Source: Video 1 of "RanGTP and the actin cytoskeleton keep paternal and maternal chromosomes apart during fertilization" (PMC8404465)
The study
The authors developed live imaging of mouse eggs cultured with sperm, to follow maternal and paternal chromosomes in 3D from around egg-sperm fusion until the egg leaves meiosis II, and to ask what controls where the paternal chromosomes lie.

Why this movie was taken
It tests the labelling method. A mouse egg was injected with mRNA for mCherry-MBD-NLS, a methyl-CpG-binding domain that binds DNA and marks chromosomes. Sperm came from transgenic mice carrying Su9-DsRed2, used as a sperm tail marker. The zona pellucida was softened with glutathione. Single panel: fluorescence in cyan over a grey transmitted-light image. Both markers are red fluorescent proteins; they appear to share the cyan colour, though the paper does not state this. One frame every 3 min; the printed clock runs from -30 to 210 min, with 0 being sperm binding to the egg. No scale bar is visible.

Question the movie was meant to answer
Where and when are the sperm tail and chromosome signals seen on and in the egg, and how do they relate to each other?

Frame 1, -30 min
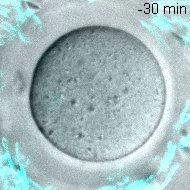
A mature mouse egg waits at metaphase of meiosis II, its chromosomes normally held on a spindle beneath the cortex until a sperm fuses. Fusion then triggers calcium oscillations that release the arrest, and the egg completes anaphase and extrudes a second polar body while the compact sperm chromatin is remodelled.

The two markers report different compartments. Su9 is a mitochondrial targeting sequence, so DsRed2 should sit in the mitochondria of the sperm midpiece. The egg makes mCherry-MBD, which should reach paternal DNA only once a sperm has opened to the egg cytoplasm. A tail signal can therefore mark arrival, and a head signal that appears later would mark access to the egg's contents. As both seem to share one display channel, shape and position must tell them apart.

Thirty minutes before binding, the egg is intact, round and apparently unfertilized. Bright, streaky sperm midpieces crowd around it but stay separated from its membrane by a clear gap, probably the softened zona and perivitelline space. A faint patch inside the egg, toward one side, is probably a weak MBD label on the maternal metaphase chromosomes, though it is too weak to be sure. No paternal chromosome signal is evident.

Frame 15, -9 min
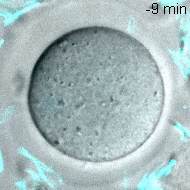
The egg is still waiting at its arrest while sperm keep working at the zona, and no fusion is evident. Most midpieces take up new positions and angles at every time point, so these sperm are moving or being replaced; their smeared outlines probably reflect beating during the scan. One sperm behaves differently: from -24 to -9 min a dark, unlabelled head stays at nearly the same spot in the zona, pointing toward the egg, with its labelled midpiece behind it by -9 min. It is probably lodged in the softened matrix and pushing, although one sperm could have replaced another there. By -9 min, one faint midpiece signal elsewhere lies almost at the egg's edge; a single time point cannot show whether that sperm is crossing the zona or lies above or below the egg's equator.

Inside the egg, the faint patch stays in the same region throughout while the sperm outside rearrange. That persistence strengthens its reading as MBD on maternal chromosomes, probably anchored on the meiotic spindle, though its blurred shape shows no chromosome arrangement. The egg stays round, with no second polar body and no new internal signal that could mark paternal DNA.

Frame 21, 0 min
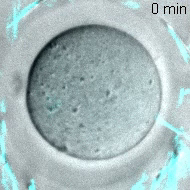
A sperm has now crossed the zona and reached the egg membrane, the first contact in this movie. Its Su9-DsRed2 midpiece lies along a radial path from the zona to the egg's edge. A sperm had been lodged at this same site since about -24 min, and is probably the one that then crossed the gap within one 3 min interval. Slow work through the zona followed by a quick crossing fits flagellar thrust against the matrix, then release into the perivitelline space. The faint midpiece near the egg's edge at -9 min was gone by -6 min and was not the binding sperm.

The egg also turns in that interval: its granules and presumed maternal patch rotate together by about 10°, after staying within a degree or so at each step from -21 min on. Thrust from the arriving sperm probably turned the egg within its zona.

Contact is nearly opposite the presumed maternal MBD patch, consistent with mouse sperm usually binding away from the microvillus-poor cortex over the spindle. A trace of signal continues just inside the egg's edge, too faint to tell the front of the midpiece from MBD on the head, so binding is shown but fusion is not.

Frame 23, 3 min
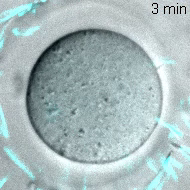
The sperm that reached the egg has stayed attached for a second time point, so this is more than a brief collision. Its Su9-DsRed2 signal still meets the membrane at nearly the same place, even though the egg has shifted by about 2 µm, if it is about 75 µm across, and carried its granules and presumed maternal MBD patch along. In mouse, Izumo1 on the sperm binds Juno on the egg, and that adhesion probably holds it here.

Only the base stays put: farther out, the midpiece signal is now broader and broken instead of one straight streak. The tail is therefore probably still flexing. In a mouse study of single sperm on zona-free eggs, the flagellum beats for about 2 min after contact, stops, and egg dye reaches the head about 3 min later [PMC4990900]; this sperm may be near that stop, but fusion is not shown.

A spot 2–3 µm wide now lies just inside the egg's edge, in line with the midpiece. It is shorter than a sperm head and could be the front of the midpiece or the first MBD on paternal DNA. A second, fainter midpiece lies close to the egg farther along the same side, another arriving sperm or one at a different depth. The egg shows no sign of resuming meiosis.

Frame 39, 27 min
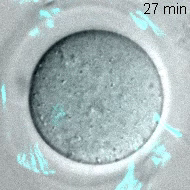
The bound sperm has probably fused with the egg by 27 min. The spot just inside the egg's edge stays 2–3 µm wide from 3 to 21 min, then grows to about 4 µm by 27 min. That is where the head should be, so the growth is probably egg-made MBD binding paternal DNA. The apparent break between it and the Su9-DsRed2 midpiece lies in the bright rim of the egg, where the display hides fluorescence, so the two may be continuous; the small early spot could have been the front of the midpiece. In another egg from this study, MBD also appears at the front end of a midpiece that was already attached.

From 6 min the midpiece is straight and keeps one angle while the sperm outside keep rearranging, which fits the beating arrest that precedes fusion by about 3 min in other work [PMC4990900]. Fusion may therefore be well before 27 min, with MBD delayed until the tightly packed DNA becomes accessible. Most of the midpiece remains outside, so the head leads and the tail lags. The second nearby midpiece was gone by 6 min.

From about 3 min on, the granules rearrange more between time points than before binding, perhaps through calcium-driven cytoplasmic movement or a focus shift. The maternal patch shows no clear anaphase, and no second polar body is visible.

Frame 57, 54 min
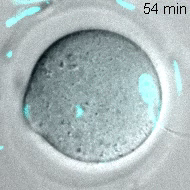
Fusion is now clear: the egg has left its meiosis II arrest and is taking in the sperm. The maternal MBD patch brightens by 36 min and divides by 39 min, confirming its identity and marking anaphase II. One chromatid set reaches the nearest cortex while its sister moves toward the egg's centre. By 54 min the cortex over the outer set bulges, with an indentation beside it, probably the start of second polar body extrusion; none has separated yet.

The paternal MBD signal swells from a small spot to an oval of roughly 19 by 10 µm by 45 min, assuming a 75 µm egg, and then stops growing. That is too broad for a bent midpiece. Egg factors are probably replacing protamines with histones, decondensing the chromatin, though display saturation may exaggerate its size. The mass also begins to move along the cortex, away from the entry site.

The Su9-DsRed2 midpiece stays outside through 48 min. At 51 min its outer part is shorter, and by 54 min it has slipped in, trailing from the paternal chromatin along the cortex, while a thin unlabelled line at the entry site is probably the rest of the tail, still outside. So DNA labelling precedes midpiece entry.

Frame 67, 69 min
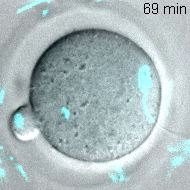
The fertilized egg is extruding its second polar body. At 57 min a furrow indents mainly one side of the bulge. By 60 min a boundary spans its base, and by 69 min it is a round bud with a narrow neck, holding the outer MBD-marked chromatids. An actomyosin ring probably constricts around the central spindle, keeping cytoplasmic loss small. Final abscission cannot be judged here. The retained maternal set drifts back about 7 µm toward the bud, perhaps because the spindle midzone shortens or cytoplasm flows that way.

Paternal chromatin stays near the opposite cortex but becomes narrower, and by 57 min it has slid farther from the entry site. Granules on its side move the same way at that step, and more than those on the opposite side, so local cytoplasmic flow probably helps carry it. In other mouse studies, sperm chromatin decondenses, then partly recondenses around telophase II. This fits, although a change in viewing angle could also narrow it.

The Su9-DsRed2 midpiece is now clearly inside, curving through cytoplasm from chromatin toward the entry site, which confirms its entry. It seems to remain joined to the paternal DNA and to follow it, while the thin unlabelled tail still protrudes outside.

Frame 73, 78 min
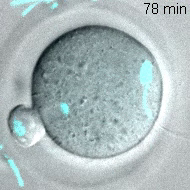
The egg is finishing its second polar body while the paternal chromatin stays compact. The polar body appears larger at each time point and now rests broadly against the egg, with the egg's outline running more distinctly beneath it. Cytoplasm may still have entered before the neck closed, but the bud's changing texture suggests it also rolled or came into focus, so true growth and abscission remain uncertain. By 78 min the egg's granules and the polar body have turned the same way by a few degrees, so the egg is probably rotating slowly within its zona and carrying the bud. The polar body's MBD-marked chromatids stay on the far side. The retained maternal set remains small and dense, showing no pronuclear swelling.

The paternal MBD signal remains narrow, supporting partial recondensation over a passing defocus. The Su9-DsRed2 midpiece still trails from it, now slightly straighter and longer in projection, so the two probably remain physically linked. The unlabelled tail still protrudes.

At 72 min another midpiece lies near the egg and is gone by 75 min. No second sperm enters, compatible with a membrane block to polyspermy, though a brief approach cannot test it.

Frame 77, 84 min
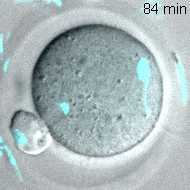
The egg keeps turning slowly within its zona while its second polar body settles against it. Over both steps the granules rotate by about 5° and the polar body, with its MBD-marked chromatids, moves along the egg's curve by about the same angle, so the egg is mostly carrying the bud rather than the bud rolling over it. The egg keeps an unbroken outline beneath it, which favors a nearly closed or closed neck. A fine line at the contact by 84 min could be a midbody remnant, but also a membrane fold, so abscission is still unproven.

The retained maternal chromatin stays small and dense, and the paternal chromatin stays compact, with no sign of pronuclear swelling. Paternal chromatin and the Su9-DsRed2 midpiece shift together by a small amount in the same sense, as expected if they are linked and the egg turns. The protruding tail is fainter, either drawn in slightly or out of focus.

At 84 min another sperm lies along the zona, its midpiece labelled but its head dark. This unfused sperm acts as an internal control: MBD marks sperm DNA only after access to egg cytoplasm.

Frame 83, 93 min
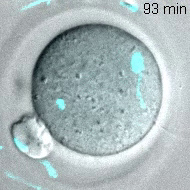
The polar body keeps changing while both chromatin sets inside the egg stay compact, so there is still no pronuclear swelling. The polar body's margin on one side turns from smooth to ruffled, and its MBD-marked chromatids flatten into a crescent against the side away from the egg. Continued cortical contractility, with small blebs or folds, could do this, although rolling could also turn the chromatids edge-on. The fine line at the contact does not persist, which weakens my midbody suggestion; abscission remains unproven.

Inside the egg, paternal chromatin slides along the cortex with its Su9-DsRed2 midpiece, moving roughly 11° farther from the entry site. The granules and polar body turn the same way by only about 3–5°, so egg rotation explains less than half of the slide, and cytoplasmic flow or cytoskeletal pulling probably supplies the rest. The maternal set wanders by a couple of micrometres without following. The protruding tail stays at its site while the midpiece moves away, as expected if the zona holds the tail while the egg turns; the unlabelled part between them must bend or be drawn in.

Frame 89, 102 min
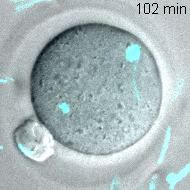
The egg is turning again partly as a unit, while both chromatin sets remain compact. The paternal chromatin and its trailing Su9-DsRed2 midpiece keep moving along the cortex away from the entry site, while the maternal set shifts the opposite way on the other side, as in-plane rotation predicts. Granules and polar body turn by about 5° but the paternal set by about 10°, so cytoplasmic flow or active transport probably contributes.

The paternal MBD signal becomes rounder without clear enlargement, suggesting reorientation or modest reshaping rather than pronuclear swelling. The midpiece is thinner and fainter by 96 min but keeps its full length of about 20 µm and still follows the chromatin, so it is not breaking up; greater depth or spreading of its marker protein could dim it. Mitochondrial loss usually comes later in mouse embryos. The protruding tail is still visible at 99 min but hard to see at 102 min, where another sperm crosses the site.

The polar body smooths along one edge and develops bumps along another, supporting continued cortical remodelling. More sperm gather near the entry side, but none enters.

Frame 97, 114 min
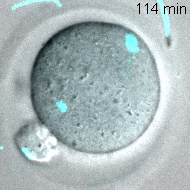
The egg's turning pauses while the paternal chromatin keeps moving along and toward the cortex. The granules and maternal chromatin show almost no net rotation. The paternal set advances about 6° and comes about 3 µm closer to the cortex, mostly after 108 min, exceeding the egg's own slight drift. Granules rearrange at every time point, so local cytoplasmic flow or cytoskeletal pulling probably moves it, though slow tilting remains possible.

The paternal MBD signal goes from broad to elongated without clear enlargement, suggesting reorientation. The Su9-DsRed2 midpiece still points away from it, but by 111 min its far end has swung inward from the cortex, and by 114 min it looks dimmer and about a quarter shorter. It is probably tilting toward the line of sight; mitochondrial loss cannot be excluded. The unlabelled tail is faintly visible again at the entry site at 105–111 min and not evident at 114 min.

Neither set shows pronuclear swelling. Rounded, refractile bumps appear on the polar body's egg-facing side, probably blebs or vesicles. At 114 min an outer sperm again has an unlabelled head.

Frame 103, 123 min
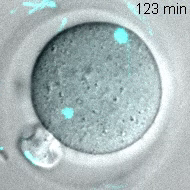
The egg turns again, and both chromatin sets take part. After little movement by 117 min, the granules rotate by about 5°, the paternal chromatin slides along the cortex by about 14°, and the maternal set circles in the same sense on the other side. The polar body turns less than either, so cytoplasmic flow or cytoskeletal pulling within the egg probably adds to any whole-egg rotation.

The paternal MBD signal rounds up without clear enlargement. The maternal signal becomes slightly broader and lobed, which could be early loosening or a new viewing angle; neither set shows clear pronuclear swelling. The Su9-DsRed2 midpiece, shorter and faint at 114 min, is traceable again over about 20 µm and still trails from the paternal chromatin. It is no brighter than before, so tilting explains its passing shortness better than breakage or detachment, while its marker has dimmed.

The polar body's egg-facing bumps subside, and by 120 min a cleft sets off a clear lobe on another side, probably a bleb or fold. At 123 min another midpiece approaches the egg, without evident fusion.

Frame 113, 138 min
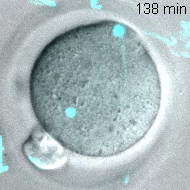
The fertilized egg is raising its cortex over the paternal chromatin, probably forming a fertilization cone. The dome is slight at 129 min, clear by 132 min and persists through 138 min, with the cortex flattening or slightly indenting on one side. The paternal chromatin moves outward into it while the earlier turning largely stops. In other mouse work, RanGTP around chromatin promotes actin assembly and contractility in the overlying cortex; that probably acts here, though actin is unlabelled. Passing sperm are unlikely to be pressing it into shape, since they change position while the dome stays.

The paternal MBD signal becomes rounder and slightly smaller. The maternal signal stays lobed through 129 min, then becomes smooth and round from 132 min. Chromatids are probably coalescing, perhaps as nuclear envelopes assemble, but neither set swells. The lobes at 123 min therefore were probably not the start of loosening.

The Su9-DsRed2 midpiece still trails inward from the paternal chromatin. The polar body's cleft fades by 132 min and a notch returns at 138 min, so its cortex remains changeable.

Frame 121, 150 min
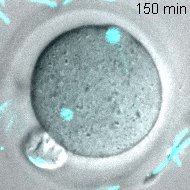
Both chromatin sets are probably starting to become pronuclei. The maternal MBD signal broadens and turns uneven by 144 min, and the paternal signal enlarges clearly by 147 min; by 150 min the paternal is nearly a fifth wider than at 138 min and the maternal about a seventh. The maternal signal also looks less solid, as expected if chromatin loosens and MBD spreads through a larger volume. Nuclear import inside newly sealed envelopes probably drives this swelling, though envelopes are unlabelled.

The fertilization cone subsides over the same period, and starts first. The dome stands nearly 4 µm above the egg's curve at 138 min, about 3 µm at 141 min, just over 2 µm at 144–147 min, and remains only as a slight shoulder at 150 min, assuming a 75 µm egg. The paternal chromatin moves inward with the cortex and stays just beneath it. An enclosing envelope could weaken the chromatin's RanGTP signal to cortical actin, but the cone begins to fall before the paternal mass visibly swells.

The faint Su9-DsRed2 midpiece still trails from the paternal chromatin. The polar body refolds and becomes angular at one edge, then rounder, so its cortex remains changeable. Outer sperm heads remain unlabelled.

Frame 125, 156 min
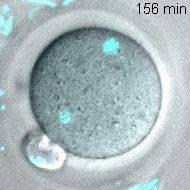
The paternal pronucleus is probably starting its migration inward. From 150 to 153 min the last slight shoulder nearly disappears and the paternal MBD mass already moves about 2 µm inward. By 156 min the egg's outline is smoothly round, and a clear strip of cytoplasm, a few micrometres wide, separates the mass from the cortex; its centre has moved about 5 µm in 6 min, assuming a 75 µm egg. In other mouse zygotes, the flattening fertilization cone pushes the paternal pronucleus inward quickly, before slower cytoskeletal transport [PMC7864974]. The timing here fits that, though actin is unlabelled and tilting could add to the apparent shift.

Both chromatin sets keep loosening. The paternal and maternal signals each widen by a little under or about a tenth, and the maternal becomes patchy, as expected if MBD now marks separate dense regions in a swelling nucleus. The maternal set barely moves, so the contents are not all shifting together.

The Su9-DsRed2 midpiece is faint and broken, but its remnant still trails from the paternal chromatin; dimming of its marker or a change in depth is likelier than loss.

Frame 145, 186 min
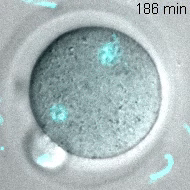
Both chromatin sets are now developing into pronuclei. From 156 to 186 min the paternal MBD signal widens by about a third and the maternal by a quarter to a third, with the paternal still larger, as is usual in mouse. Both become granular, and by 186 min the maternal signal is a patchy ring around a dim centre. Nuclear import is probably swelling each nucleus while chromatin spreads to its periphery or around nucleolus precursors, though no envelope is resolved. Polar body chromatids stay compact, so this swelling is not a general change in MBD signal.

The paternal pronucleus moves inward mostly between 159 and 165 min, then only creeps. This fits an early push followed by slower cytoskeletal transport. The maternal one drifts a few micrometres sideways without clearly approaching the centre.

The Su9-DsRed2 midpiece comes to lie alongside the paternal pronucleus. Its inner part is still faintly visible at 165–180 min while its other end emerges on the cortical side from 168 min, so the pronucleus is probably slipping inward past a persisting midpiece rather than the midpiece swinging around. The polar body keeps refolding, then its transmitted image blurs by 186 min, probably because it rolls out of the focal plane.

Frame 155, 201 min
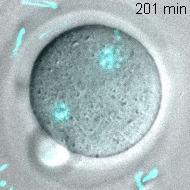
The paternal pronucleus has resumed its inward migration, moving past the sperm midpiece. It barely moves to 189 min, then travels roughly 3 µm inward by 201 min, about 0.3 µm per minute, assuming an egg diameter of about 75 µm. This is faster than the creeping I described before. In other mouse zygotes, a local actin push and then a microtubule network moved by dynein carry the paternal pronucleus inward [PMC7864974], which probably applies here. The maternal pronucleus shifts only about 1 µm, so simple egg drift cannot explain the difference.

The Su9-DsRed2 midpiece is clearer by 195–201 min as a straight strand nearly 20 µm long, running from near the cortex to alongside the pronucleus. It is therefore intact, not lost. The end that earlier met the chromatin now lies some 8 µm outside the pronucleus on its cortical side, so that junction has probably come apart, although contact along the side, or at another depth, remains possible.

The paternal pronucleus nearly stops swelling while the maternal one keeps widening, by a little under a tenth. The polar body becomes a smooth blur, probably out of the focal plane, so its true shape cannot be judged. A faint outer midpiece appears in the clear gap at 198 min, without evident fusion.

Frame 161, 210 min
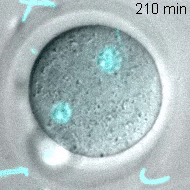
Both pronuclei keep expanding, and the paternal one edges inward by only about 1 µm, so its faster run up to 201 min was brief. Each MBD signal widens by roughly a twentieth. Patchy MBD with brighter foci fits methyl-CpG-rich heterochromatin emerging as chromatin loosens. About 40 µm still separates the pronuclei in projection, so the movie ends well before they meet.

The Su9-DsRed2 strand keeps its place from near the cortex to alongside the paternal pronucleus and becomes fainter and beaded by 210 min. Its mitochondria have thus persisted beside the paternal nucleus for over two hours after entry, whether or not a connection remains. Beading could be early loosening of the mitochondrial sheath, but low signal would look the same.

Another short midpiece signal stays close to the egg from 204 min, without an MBD-labelled head, so no second fusion is evident. The polar body chromatids remain compact.

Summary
A mouse egg arrested at metaphase II turns sperm fusion into two linked programs: completing its own meiosis and remodelling the sperm's DNA. Here, a sperm reached the membrane at 0 min, nearly opposite the maternal chromosomes, as the egg turned by about 10°. Its inner spot stayed small until 21 min and had grown by 27 min, probably as egg-made MBD bound paternal DNA after fusion. Maternal chromatids separated by 39 min, and the second polar body formed from about 54 to 69 min. Meanwhile, paternal chromatin swelled until 45 min, probably as egg factors replaced protamines, then became compact by 69–78 min. The Su9-DsRed2 midpiece entered behind it, mostly between 48 and 57 min.

The egg then rotated slowly, and the paternal chromatin travelled farther than that along the cortex, its midpiece trailing. From 129 min the cortex domed over it, highest near 138 min, probably as an actin-driven fertilization cone; the dome then subsided as both chromatin sets swelled. By 156 min the paternal pronucleus was moving inward, and later it passed the midpiece. At 210 min both pronuclei were enlarged, patchy and still about 40 µm apart, assuming a 75 µm egg.

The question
The movie answers this mostly, though only partly for exact timing. Su9-DsRed2 marks sperm midpieces outside the egg from the start (-30 min) and the binding sperm at 0 min. MBD marks paternal DNA later: an ambiguous inner spot at 3 min, a probable head by 27 min and unmistakable chromatin by 54 min. The head therefore leads and the midpiece follows it in. The 54, 69 and 93 min frames show the midpiece trailing from the chromatin. It keeps its length of about 20 µm but dims, still trailing at 150 min. By 201 min it lies alongside the pronucleus, and the end that met the chromatin points to the cortex, so the original junction has probably parted. Unfused sperm have dark heads. The shared display channel, hidden signal in the egg's bright rim and the 2D view leave the instant of fusion and the exact junction unresolved.

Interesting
1. Paternal chromatin swells, compacts and swells again (54, 93 and 210 min). Egg meiotic exit may impose recompaction before the nucleus forms. I am fairly confident of the sequence, less of true volume. Measuring 3D volume with labelled histones, while delaying anaphase II, would test whether the phases shift together.

2. Paternal chromatin travels far along the cortex from the entry site (54–138 min), so the later cone rises elsewhere. From 57 to 138 min it moves about 50°, while granules and polar body turn about 25–35° the same way. Egg rotation thus explains perhaps half or more, and cortical or cytoplasmic flow could add the rest. The difference is clear, its cause uncertain. Tracking the cortex and granules in 3D, with actin or microtubule inhibitors, would separate these.

3. The cone begins to subside (141–144 min) before the paternal chromatin visibly swells (147 min) and the pronucleus leaves the cortex (153–156 min). Envelope assembly may end chromatin's RanGTP signal to cortical actin, but an earlier change in the egg could lower the cone first. The order is moderately secure, the causation a guess. Imaging actin and a nuclear envelope marker together, then blocking Ran signalling or delaying envelope assembly, would test it.

